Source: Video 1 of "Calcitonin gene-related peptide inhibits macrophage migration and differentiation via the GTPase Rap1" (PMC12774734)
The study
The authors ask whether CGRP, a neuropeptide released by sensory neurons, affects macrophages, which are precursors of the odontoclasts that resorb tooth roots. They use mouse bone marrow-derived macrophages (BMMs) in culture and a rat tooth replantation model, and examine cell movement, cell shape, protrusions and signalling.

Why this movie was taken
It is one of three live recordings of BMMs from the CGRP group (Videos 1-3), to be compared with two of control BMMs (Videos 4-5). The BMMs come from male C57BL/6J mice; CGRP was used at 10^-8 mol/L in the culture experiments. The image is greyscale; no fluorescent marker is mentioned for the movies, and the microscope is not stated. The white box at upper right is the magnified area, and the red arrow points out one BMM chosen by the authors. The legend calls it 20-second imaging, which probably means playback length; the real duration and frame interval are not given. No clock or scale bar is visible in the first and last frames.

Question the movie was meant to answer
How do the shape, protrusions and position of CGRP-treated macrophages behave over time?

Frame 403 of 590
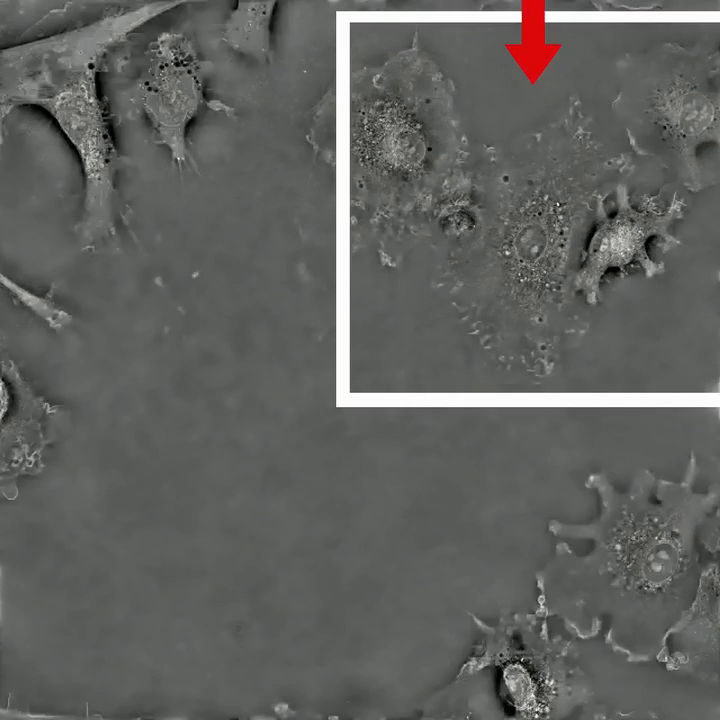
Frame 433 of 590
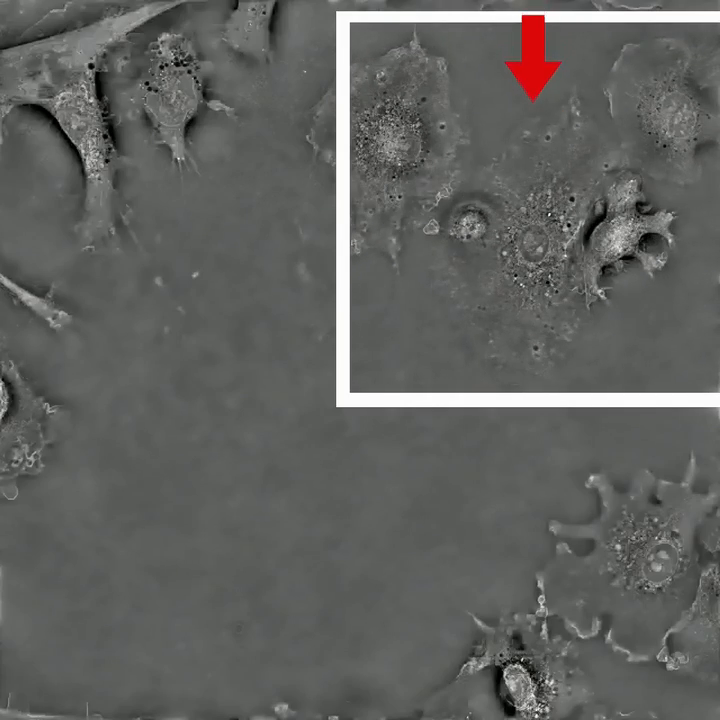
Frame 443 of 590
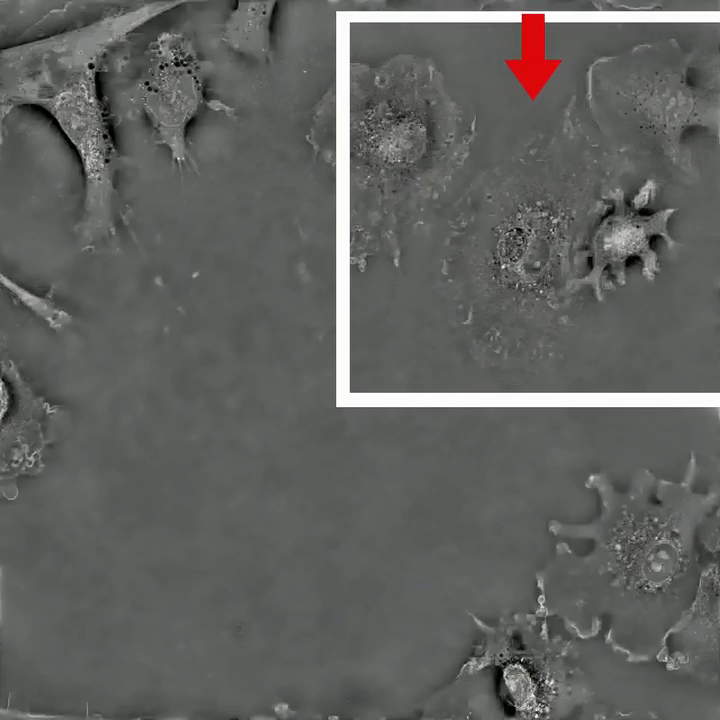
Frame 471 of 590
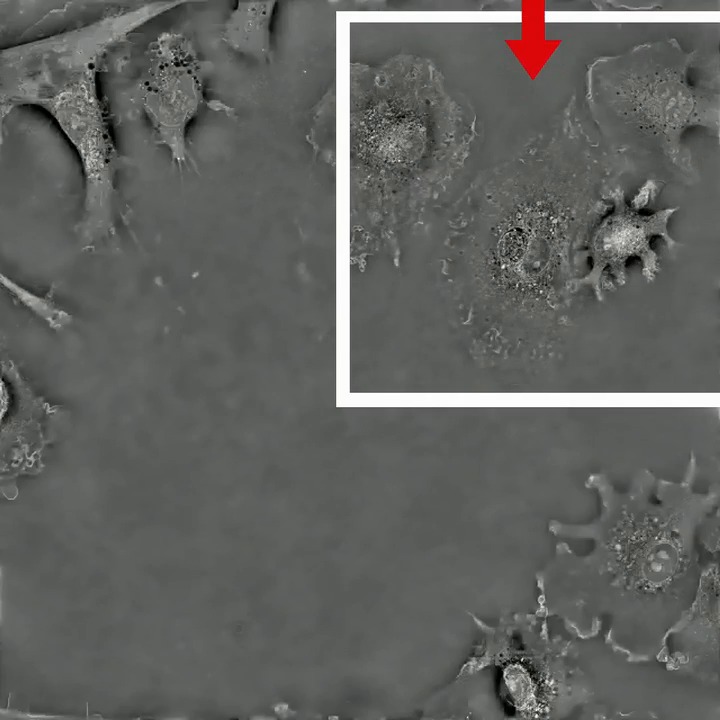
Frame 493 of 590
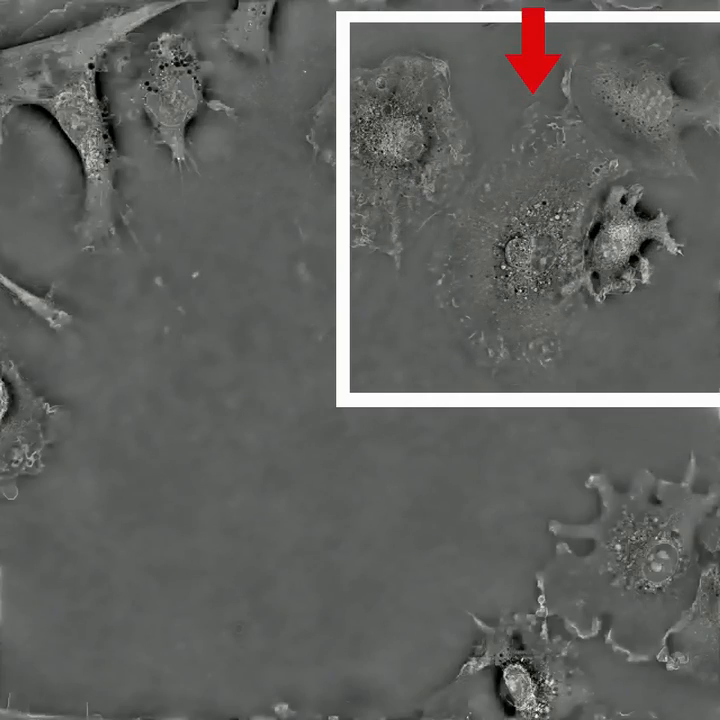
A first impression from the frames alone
The marked macrophage probably engulfs a rounded body and parks it against its nucleus within one image step. Seen: a ringed knob appears beside the marked cell (397-403) and becomes a compact granular dome with a dark surround (413-433). At 443 the dome is gone, and a rimmed oval packed with coarse dark granules lies against the nucleus, about one nuclear length from where the dome was. The nucleus has hardly shifted and the granules are crowded around both. Established: macrophages close actin cups around targets and carry phagosomes inward along microtubules. Inference: this is phagocytosis or efferocytosis in a CGRP-exposed precursor, which a migration movie was not designed to show. A small live cell taken in whole (cell-in-cell) or a fusion that adds a nucleus also fits one step. Engulfing and fusing are different fates for an odontoclast precursor.

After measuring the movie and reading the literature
Macrophage probably swallows and compacts a cell-sized body
In one of five movies, one CGRP-treated mouse macrophage appears to take in a body nearly as large as its own nucleus, which then sits against the nucleus and shrinks over the next four images into a dense bright ball, as a swallowed dead cell would.

Macrophages eat dying cells, and one marked cell out of five (one per movie) probably does so here. The deciding tests, optical sections and membrane, DNA and acidity dyes, cannot be run on these files, so internalisation is inferred, not shown.

The observation holds, with a correction about time. The magnified box contains only 20 distinct images, each held for about 30 frames, with essentially frozen surroundings. The reported event spans three images: a ruffled granular patch left of the marked cell's nucleus; a sharp dome about 28 px wide; then no dome, but a rimmed 28x42 px oval full of dark granules against the nucleus, 48 px or 1.2 nuclear lengths away.

The strongest evidence comes after the reported window. A body stays beside the nucleus to the end. Its hand-fitted area falls from 924 to 284 px2 and its mean brightness over background rises from -4 to 61. The host nucleus and nucleolus stay visible alongside, so this is not the host dying. A dark crescent and later a dark vacuole border the body.

Several measurements weaken this. Automated segmentation did not reproduce the shrinkage, because it caught only bright fragments of the early oval. The oval is larger and far darker than the dome, so brightness does not link them. The host nucleolus also brightened, from 42 to 61, and the last two images are softer, although 61% of the area loss precedes the blur. The nucleus was narrowed only briefly, and the site was granular before the oval arrived.

My reading is uptake and compaction of a large body (65%), with a dying cell or fragment as the meal at 50%. The main rival is macropinocytosis: the same cell earlier made a ruffled rosette that left only dark vacuoles. Entry of a live cell would end in similar pictures. Fusion is unlikely, because the body shows no nucleoli and ends as a uniform small ball.

Uptake was seen in none of the four other movies. One bystander in Video 3, also CGRP-treated, carries a similar dense ball; neither control showed one. One event in three CGRP movies against none in two controls says nothing about a CGRP effect.

The source paper does not report engulfment in the text, Figs 2-3 and supplements examined. The nearest paper opened, PMC11023938, already reports that CGRP raises macrophage efferocytosis and inhibits migration; inward phagosome transport and digestion are known. What is left is one unlabelled example in a BMM culture: a new case of a known kind.

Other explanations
1. Large macropinosome or vacuole cluster, dome unrelated (about 16%). For: at frame 247 the same cell makes a ruffled rosette with dark vacuoles at (480,312), gone by 277, leaving only dark discs; the oval starts as dark as background. Against: the body ends dense and bright rather than empty.
2. Live cell taken in whole (cell-in-cell, entosis) (about 9%). For: shrinkage and a vacuolar space resemble entosis stages. Against: no intact nucleus is seen inside; host nucleus narrowing was transient (30 to 22, back to 28-32 px). After death of the inner cell the pictures would look alike.
3. Body above or below the cell (about 7%). For: no optical sections; drift is possible. Against: it stays beside the nucleus for five images with a bordering crescent.
4. Fusion adding a nucleus (about 2%). Against: no nucleoli; ends as a uniform ball.
5. Focus or display artefact (about 1% for the whole sequence). It may add to the late brightening, but not create the oval.

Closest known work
Nearest: PMC11023938 (opened at passages). CGRP raised macrophage efferocytosis of neutrophils in vitro, with in vivo support, and inhibited migration. Same: CGRP, macrophages, clearance. Left as new: only one filmed, unlabelled, probable uptake in a CGRP-treated BMM culture, with no evidence that CGRP caused it.
PMC9674339 (opened at passages): microglia filmed forming phagosomes carried to the cell body. Differs: zebrafish, fluorescence, no CGRP.
PMC9184625 (opened at passages): cultured BMDMs acidify and digest apoptotic cells. Differs: fluorescent reporters, no CGRP.
PMC5624876 (opened at passages): entosis stages with inner-cell shrinkage. Differs: human tumour cells.
PMC7984381 (opened by keyword): phagosome guide; yielded only a cited title on shrinkage.
PMC12698451 (not opened; abstract): bone macrophage efferocytosis and osteoclastogenesis.
PMC5063294 (not opened; abstract): calcitonin-family peptides inhibit alveolar macrophage functions, so the direction of a CGRP effect may depend on context.

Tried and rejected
Host nucleus condensing: rejected, the host nucleus and nucleolus persist beside the body. Splice artefact as the cause: rejected, images change every 30 frames throughout and nucleus and neighbours are continuous. Automated threshold segmentation: gave no shrinkage, so jittered hand-fitted ellipses were used for brightness; jitter does not test the hand-placed outline. Lasting indentation of the nucleus as proof of internalisation: not found. Video 2's rounded body (frames 365-379): not accepted as a repeat; large, out of focus, gone in the next image, no inclusion follows. Video 4's rounded body: not accepted, it stays a separate cell.

